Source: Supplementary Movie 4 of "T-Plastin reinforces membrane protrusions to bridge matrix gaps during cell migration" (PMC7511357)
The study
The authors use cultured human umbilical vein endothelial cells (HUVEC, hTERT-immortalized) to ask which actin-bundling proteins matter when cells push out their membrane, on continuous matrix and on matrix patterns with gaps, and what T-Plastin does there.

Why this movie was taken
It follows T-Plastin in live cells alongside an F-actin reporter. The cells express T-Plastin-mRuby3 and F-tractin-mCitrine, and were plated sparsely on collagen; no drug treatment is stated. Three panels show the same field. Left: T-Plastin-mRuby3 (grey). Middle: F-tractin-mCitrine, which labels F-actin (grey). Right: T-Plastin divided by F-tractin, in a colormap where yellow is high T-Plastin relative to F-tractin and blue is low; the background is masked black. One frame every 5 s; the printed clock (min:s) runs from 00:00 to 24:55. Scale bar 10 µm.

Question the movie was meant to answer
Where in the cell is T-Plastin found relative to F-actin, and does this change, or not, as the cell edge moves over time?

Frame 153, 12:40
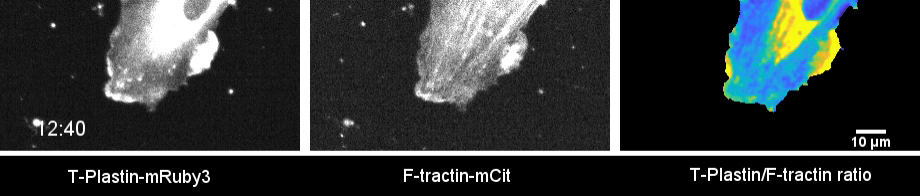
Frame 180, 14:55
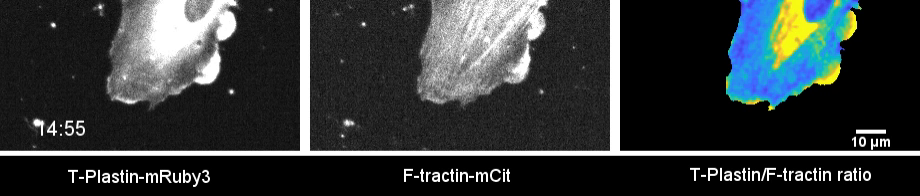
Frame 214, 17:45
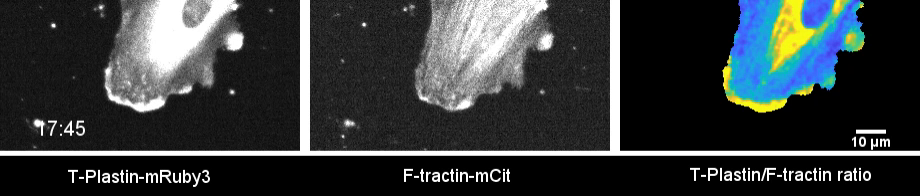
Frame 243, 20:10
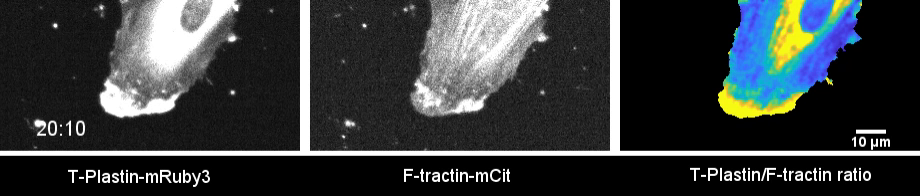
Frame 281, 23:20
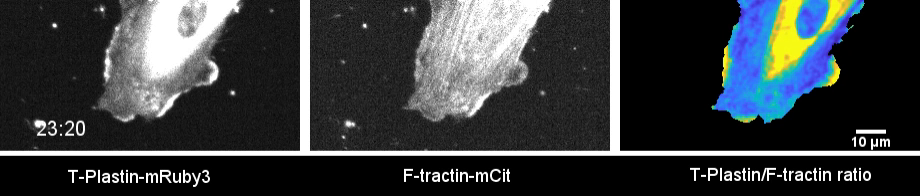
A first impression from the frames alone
T-Plastin:F-actin ratio depends on the phase of a lobe (high when spread, lower when compact) and can reset at the same site. Seen: lobes have a high ratio while broad (frames 146, 180, 243). When they compact into knobs or ribbons, F-tractin stays bright but the ratio drops to intermediate or low (flank knobs at frames 197-214, tip patches at frame 257). The ribbon beside the tip stays dense with an intermediate ratio until about frame 291, then swells and is high again by frame 300. A simple actin-density rule does not predict this. Inference: T-Plastin may bind young or loosely packed filaments, be displaced by other crosslinkers or contraction as the network condenses, or be regulated locally by calcium. Lobe thickness with soluble T-Plastin is the main competing explanation.

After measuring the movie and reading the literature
T-Plastin-to-actin ratio follows edge advance and retraction
In one blood-vessel cell, the amount of T-Plastin relative to actin is high while a patch of the cell edge pushes out and drops in 40 of 43 cases when that patch pulls back, a link between enrichment and protrusion that the paper already reports from this same movie.

At this endothelial cell's edge the T-Plastin:F-actin ratio drops in 40 of 43 episodes when a patch of membrane passes from protrusion to retraction. The mechanism cannot be settled here: there is no volume marker, FRAP or second crosslinker, and the grey panels are clipped in bright lobes. The colour panel itself is sound, with one fixed scale through the movie.

Most named examples hold. The tip patches fall from 0.89 at frame 252 to 0.43 at 273, the lower flank lobe from 0.76 to 0.18, and the ribbon sits at 0.33-0.52 until frame 289 and reaches 0.72 at 295. The upper flank knob does not fit cleanly: it is already small at frames 195-200 yet still 0.69-0.75.

Movement matters more than shape. The ratio peaks about 10 s after edge advance (r = 0.56, null 0.06), and velocity outweighs extension in a regression. At matched F-tractin the advancing edge has the higher ratio in 30 of 30 windows, which are neighbours in one cell, so actin density alone fails as a rule. Retracting edges are intermediate (0.54) between advancing (0.73) and quiet (0.38) ones, and the excess extends too deep for a registration rim.

One result narrows the reader's inference, and mine. T-Plastin intensity itself falls in only 22 of 43 events, while F-tractin holds or rises in 33. Displacement of T-Plastin is therefore not shown; what is seen is that T-Plastin does not keep pace with late actin accumulation. Selective binding to newly built protrusive actin is my favoured cause (about 60%), helped by the paper's CK666, jasplakinolide and STED results. Soluble T-Plastin in lobes of changing thickness is a serious rival (about 30%): the thick perinuclear zone is yellow too. Calcium is untested.

The finding is in the source paper. Figure 4 is titled 'Selective association of T-Plastin with extending but not retracting protrusions' and plots velocity and ratio for this cell over the full 1500 s; the text cites this movie. Figure 5a shows enrichment in a gap-crossing protrusion. The matched-actin comparison and the later F-tractin peak (24 of 30 windows) were not found there, though Fig. 4e draws unequal curves. Movie 5 agrees only for fast advance; its retracting sectors are not lower than quiet ones. Movie 8 lacks an actin channel. With one cell and clipped data, the item scores low.

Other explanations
1) Lobe thickness with soluble T-Plastin: about 30% as main cause, likely as a contributor. For: thick perinuclear zone is yellow without a lamellipodium; actin compaction with constant T-Plastin signal (T-Plastin falls in only 22/43) fits a partly soluble pool; no volume marker found in the passages and panels examined. Against: endogenous STED colocalisation, CK666/jasplakinolide results. Neither measures thickness over a cycle.
2) F-actin density as sole rule: rejected for this cell (rho 0.06; growing above shrinking at matched F-tractin in 30/30 windows), though F-tractin still has beta 0.36.
3) Channel timing, registration or rim blur: <5%; excess reaches 1.1-2 um (0.58 growing, 0.48 shrinking, 0.33 quiet) and 2-2.9 um (0.42, 0.37, 0.26), and lags span several frames.
4) Bleaching, drift, rescaling: rejected; fixed mapping, same effect in both halves.
5) F-tractin reporter bias (affinity or bundling at high expression, a check, abstract only): untested, about 5%.
6) Displacement by alpha-actinin or myosin: possible, untested here. 7) Local calcium: no evidence here; PLS3 localisation is calcium sensitive elsewhere; under 5%.

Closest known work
Nearest: PMC7511357 (opened; source). Same cell, same phenomenon, plotted for the whole movie; left over here are the event counts, the matched-F-tractin difference and the roughly 10 s later F-tractin peak, all from one clipped movie. 
PMC2910478 (opened, keyword passages): T-plastin at leading edge and distal filopodia, alpha-actinin/coronin proximal, in live B16F1 cells; spatial handover, no T-plastin/F-actin ratio seen. 
PMC7244493 (opened, keyword passages): calcium shifts PLS3 between leading edge and focal adhesions; no protrusion-cycle ratio seen. 
PMC2821400 (opened, keyword passages): L-plastin FRAP and ruffle colocalisation; different isoform. 
PMC11809415 (abstract only): F-tractin binding and bundling caveat.

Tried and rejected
'T-Plastin leaves first', my earlier reading: not supported per event (falls in 22/43 and 14/29), although pooled and matched comparisons show lower T-Plastin when shrinking (29/30 windows); withdrawn. Lobe spread as the controlling variable: beta 0.29 vs 0.45 for velocity. F-tractin density as sole rule: rejected. Upper-flank segmentation first found nothing because of a wrong box; repaired in a check, but rightmost-component selection jumps to the body edge at frames 185 and 215-225, which are ignored. Mid-tip and ribbon boxes include neighbouring lobes, so areas are approximate. Parula decoding has a colour residual of about 30; the index is a calibrated rank. Movie 5 retracting sectors go against a symmetrical rule. Calcium and alpha-actinin: no data.

